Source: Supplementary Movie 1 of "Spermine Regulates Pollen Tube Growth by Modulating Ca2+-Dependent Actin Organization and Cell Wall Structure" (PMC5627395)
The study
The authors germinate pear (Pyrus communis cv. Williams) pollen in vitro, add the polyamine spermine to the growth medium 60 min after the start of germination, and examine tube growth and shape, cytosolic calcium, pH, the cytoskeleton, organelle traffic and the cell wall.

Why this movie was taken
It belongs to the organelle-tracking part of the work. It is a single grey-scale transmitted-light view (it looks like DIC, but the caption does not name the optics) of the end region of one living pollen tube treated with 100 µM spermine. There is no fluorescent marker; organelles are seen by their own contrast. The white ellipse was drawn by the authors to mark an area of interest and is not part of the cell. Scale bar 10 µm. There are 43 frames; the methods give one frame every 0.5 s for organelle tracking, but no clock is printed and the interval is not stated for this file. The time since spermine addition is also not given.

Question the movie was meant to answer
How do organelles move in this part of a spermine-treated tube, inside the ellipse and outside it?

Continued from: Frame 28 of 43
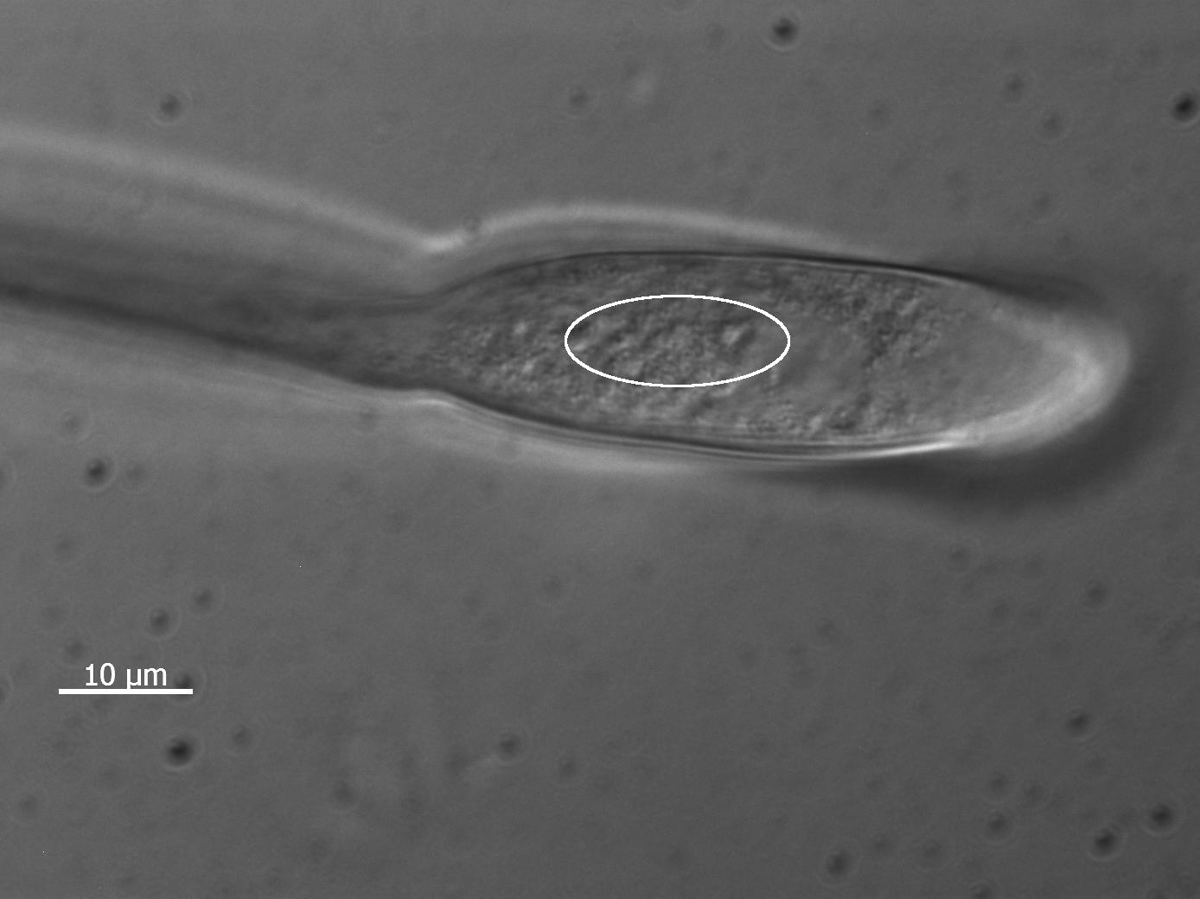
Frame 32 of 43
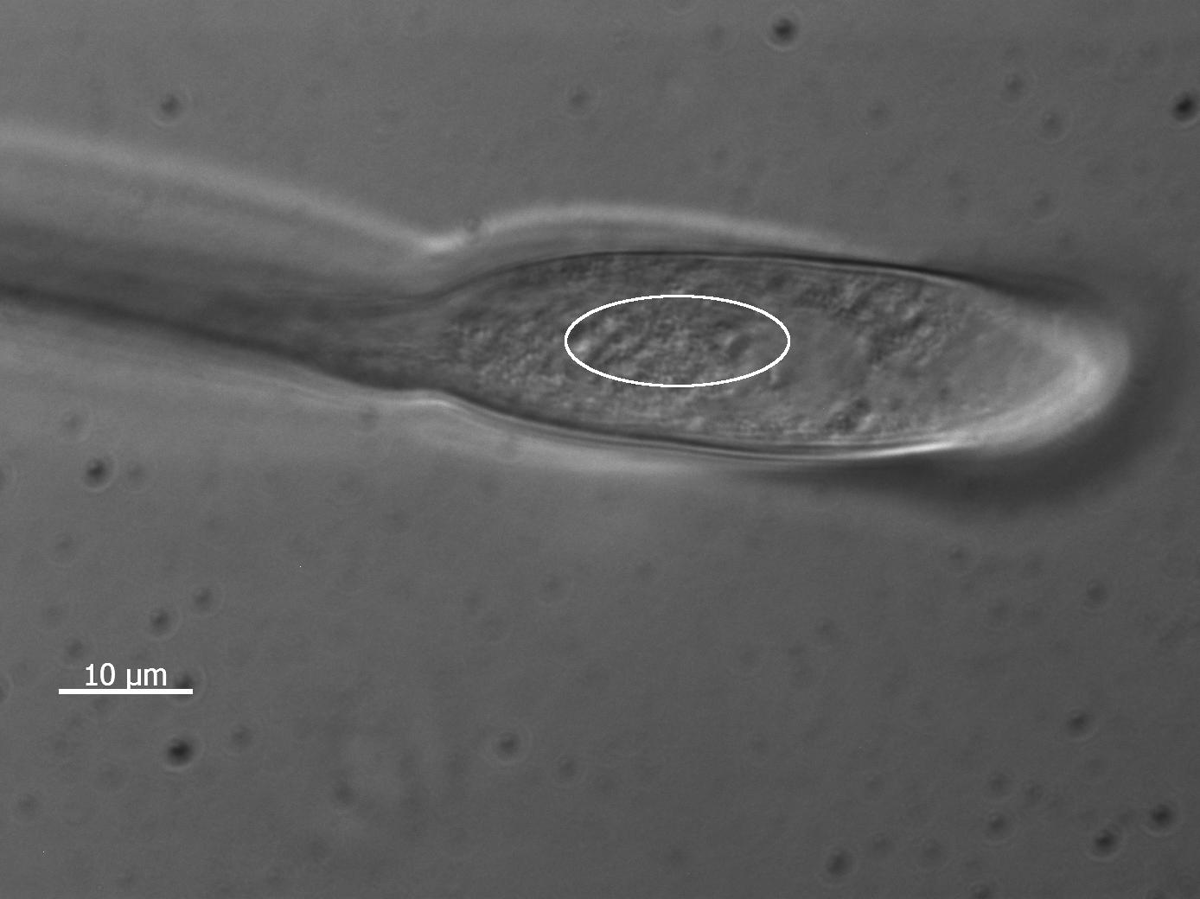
Organelles beside the wall run toward the neck, some faster than before, while the core only creeps. Along the opposite flank, the organelle followed since it left rest advances about 3.3 µm in 2 s, and a new bright one starts neckward from beside the smooth body, covering about 1.7 µm by the end. Two cargoes taking the same path in turn point to a lasting track, probably an actin bundle near the wall, rather than chance displacement.

In the ellipse, the round organelle near the apical end loses its bright face and dims; since it was first recognised it has crept about a micrometre neckward, roughly ten times slower than the peripheral cargo. At the opposite end, toward the neck, another bright organelle emerges and holds its position to within about half a micrometre. Nothing travels between them, so movement through the focal plane explains the exchange better than transport along the core. Dark granules gather near both flanks and leave the smooth body cleaner between them, as expected if a vacuole or nucleus excludes them; a fixed dark speck on the opposite flank adds to that group and shows no organelle behaviour. The tip does not measurably advance.

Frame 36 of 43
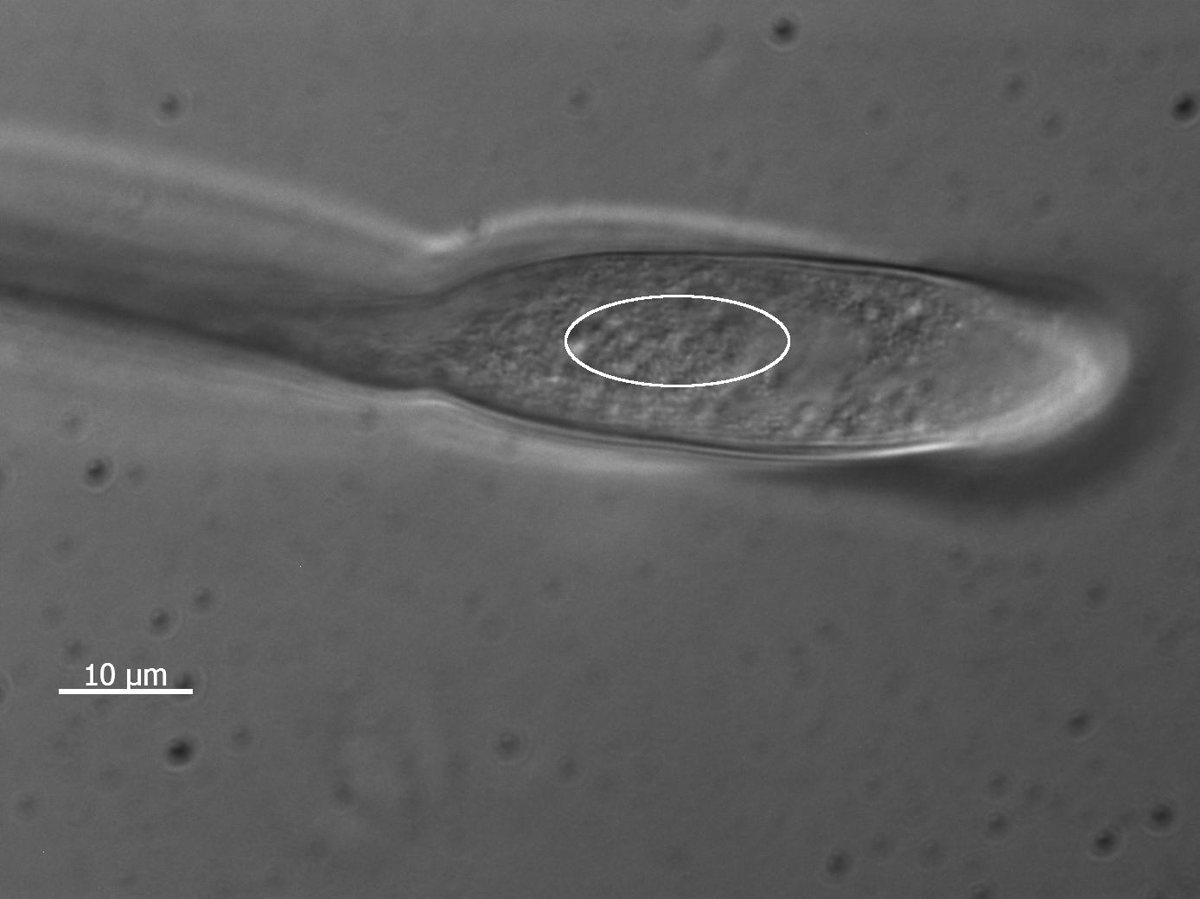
The fastest transport so far carries an organelle along the opposite flank toward the neck, about 4 µm in 2 s, or 2 µm/s. Since it left rest near the smooth body it has travelled roughly 16 µm along the wall, passing beside the whole core. The bright organelle behind it covers about 2.1 µm on the same path. Such distance, speed and constant direction rule out Brownian jostling there and fit myosin on a continuous actin track, although neither is labelled.

Organelles in the core stay caged beside this traffic. A bright organelle at the neckward end of the ellipse keeps its place to within about half a micrometre, so it now seems confined rather than briefly paused. At the core's apical end, the round organelle followed earlier merges into the grain without visibly leaving. On the flank of the coarse cluster, a round, ring-like organelle about 1 µm wide becomes distinct, probably by rising into focus, then shifts by only about half a micrometre, so the apical cluster is not swept along either. Granules blur the smooth body's margin again. Large organelles stay out of the apex, and the tip does not measurably advance.

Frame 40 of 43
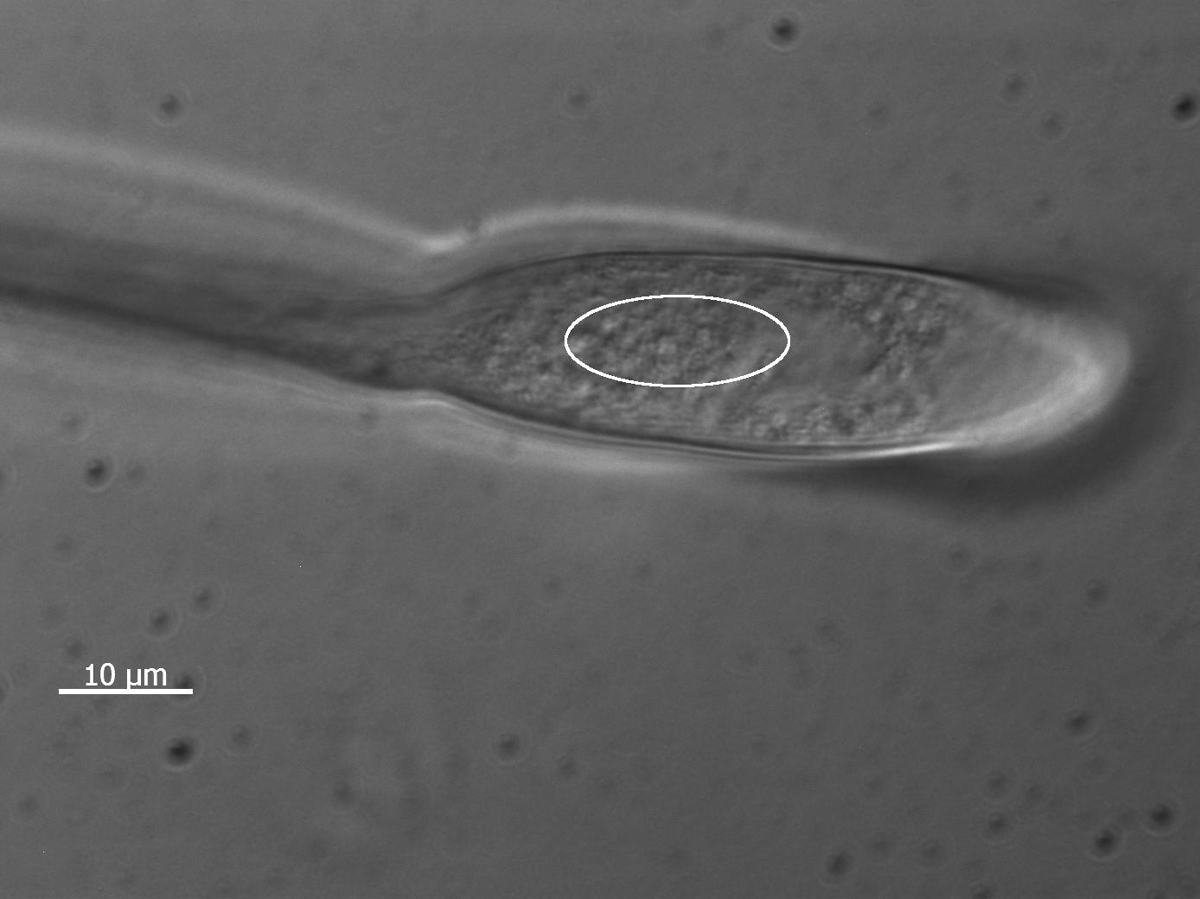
The periphery carries organelles in two directions while the core remains caged. Beside the opposite flank, the bright round organelle moves a further 2.2 µm neckward in these 2 s, slowing toward the end but keeping its course. Along the other flank near the neck, granules instead move tipward, one by about 1.5 µm. Peripheral tracks are therefore still in use but lack a single polarity, whereas a reverse fountain would send both cortical flanks tipward.

In the ellipse, the bright organelle at the neckward end dims without leaving its place, while another near it and a round one at the centre become distinct and hold their positions to within a few tenths of a micrometre. No rearward stream appears. Two ring-like organelles beside the coarse cluster are equally stationary, so the moving lanes occupy only part of the cytoplasm outside the core.

Dark granules again form an arc around the tipward border of the smooth body, supporting a persistent vacuole or nucleus that excludes them. The tip does not measurably advance, and large organelles stay behind it.

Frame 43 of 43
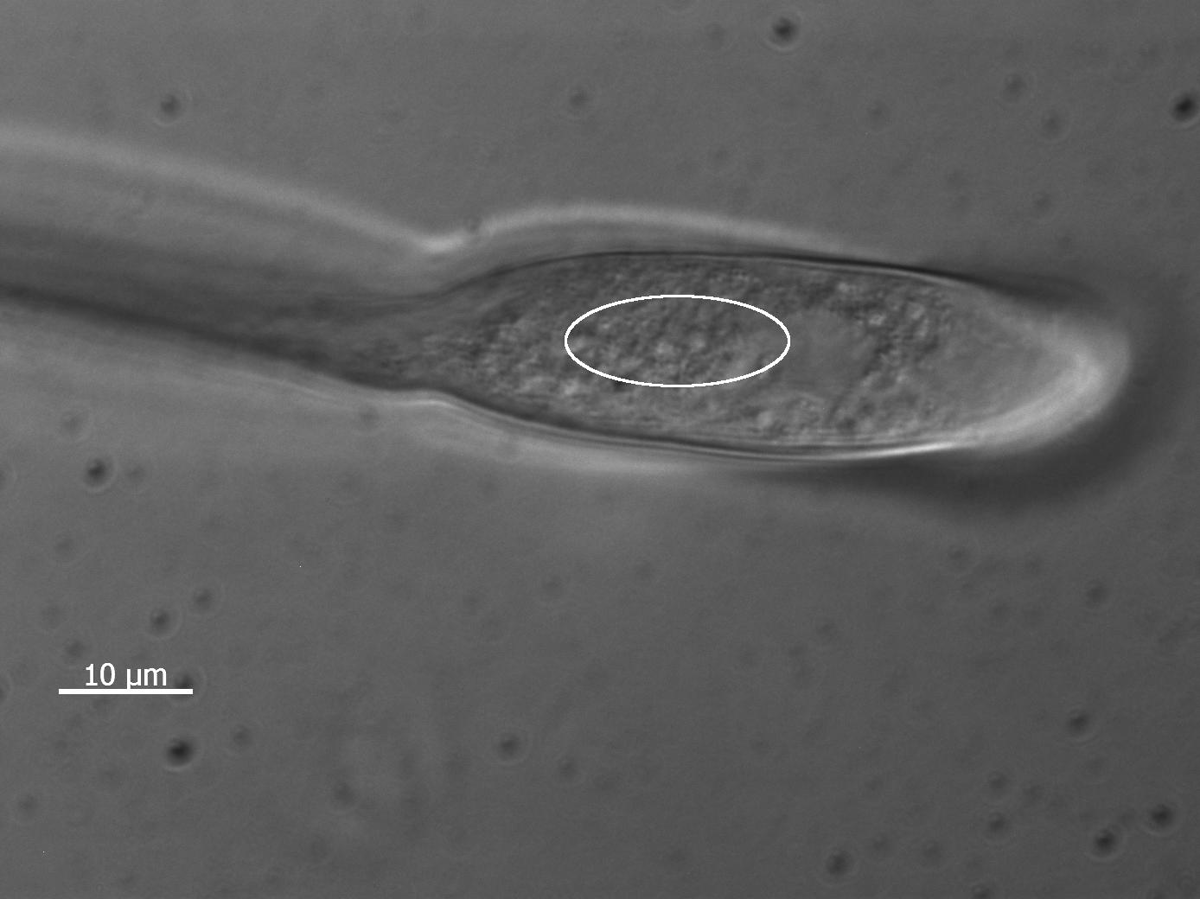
The swelling ends the movie with organelles moving along its flanks and caged in its core. In the ellipse, the round organelle at the centre keeps its place to within a few tenths of a micrometre for another 1.5 s, and a neighbour just tipward becomes distinct without travelling in. Outside, the bright organelle on the opposite flank slides another micrometre neckward, about 7 µm since it set off, while granules on the other flank near the neck move up to 1.6 µm tipward. The two ring-like organelles stay put, and the smooth body clears as granules regroup around its tipward border.

Over the roughly 21 s filmed, peripheral organelles covered as much as 16 µm at 0.5 to 2 µm/s, so some tracks probably still work; the core lacks the fast rearward stream of a healthy tube and its apical half only creeps neckward by about 0.1 µm/s. Spermine may have disorganised the central tracks and altered the polarity of the outer ones, but crowding could also cage the core, and this movie has neither an actin label nor an untreated tube. The apex excludes large organelles, and the tip moved by less than about 0.1 µm, so it grows slower than roughly 0.3 µm/min or has stopped.

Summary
A pollen tube grows where vesicles fuse at its tip. In other healthy angiosperm tubes, myosins carry organelles forward along cortical actin and back through the core. This spermine-treated tube is already swollen at 0 s, about 15 µm wide beyond a blurred neck of about 7 µm, and its wall stays intact. If frames are 0.5 s apart, the movie lasts about 21 s. Throughout, organelles beside one wall slide toward the neck, the reverse of the usual cortical direction: one leaves rest at about 5 s and travels some 16 µm by 18 s, reaching 2 µm/s, and another covers about 7 µm between 14 and 21 s. On the other flank, organelles beyond mid-swelling also tend to move neckward, whereas those nearer the neck tend to move tipward. Core organelles stay caged: one creeps only about a micrometre between 10 and 16 s, and others appear and hold their places. A smooth body roughly 5 µm across persists between core and apical granules. Large organelles stay behind the smooth apex, and the tip moves by less than about 0.1 µm. Peripheral actomyosin probably still works, with altered polarity, while the core lacks usable tracks or is too crowded.

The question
Largely answered for this tube. Inside the ellipse, organelles make small, mostly undirected movements: followed organelles shift about 0.1 µm/s on balance, its apical half creeps slowly neckward, and no fast rearward stream appears (frames 1–43). Similar residual wobbling remains in Arabidopsis pollen tubes when actin or myosin is inhibited [PMC10346980]. Outside, the pattern changes faster, and organelles near the walls make sustained directed runs of 2 to 16 µm at 0.5–2 µm/s, mainly neckward along one flank (clearest in frames 9–43) and in mixed directions along the other. Not all outside organelles travel; some beside the coarse apical cluster are stationary (frames 36–43). Dense, similar granules that move through focus limit tracking. Without an untreated tube or actin label, the movie cannot show that spermine, or actin disruption, causes this pattern.

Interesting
First, cortical organelles run neckward past a caged core, where a reverse fountain would run tipward. The direction is certain on one flank; the cause is a guess. Reversed actin polarity, or a return stream pushed outward from a blocked core, could explain it. Lifeact imaging with tracked organelles, in treated and untreated tubes, then low-dose latrunculin B, would test this.

Second, a smooth, rounded body persists between core and apical granules (clearest in frames 25, 32 and 43). It could be a vacuole or nucleus and might obstruct traffic. I am fairly confident that it is a discrete body, but not of its identity; DNA and tonoplast dyes with optical sectioning would tell.

Third, large organelles stay out of the apex and the tip does not measurably advance, although organelle transport continues behind it. Transport and growth therefore seem uncoupled, perhaps because secretion or wall yielding has failed. The exclusion looks fairly certain, although the dome is out of focus; the mechanism is a guess. FM4-64 imaging of apical secretion and measurements of wall stiffness, begun before spermine addition, would test it.

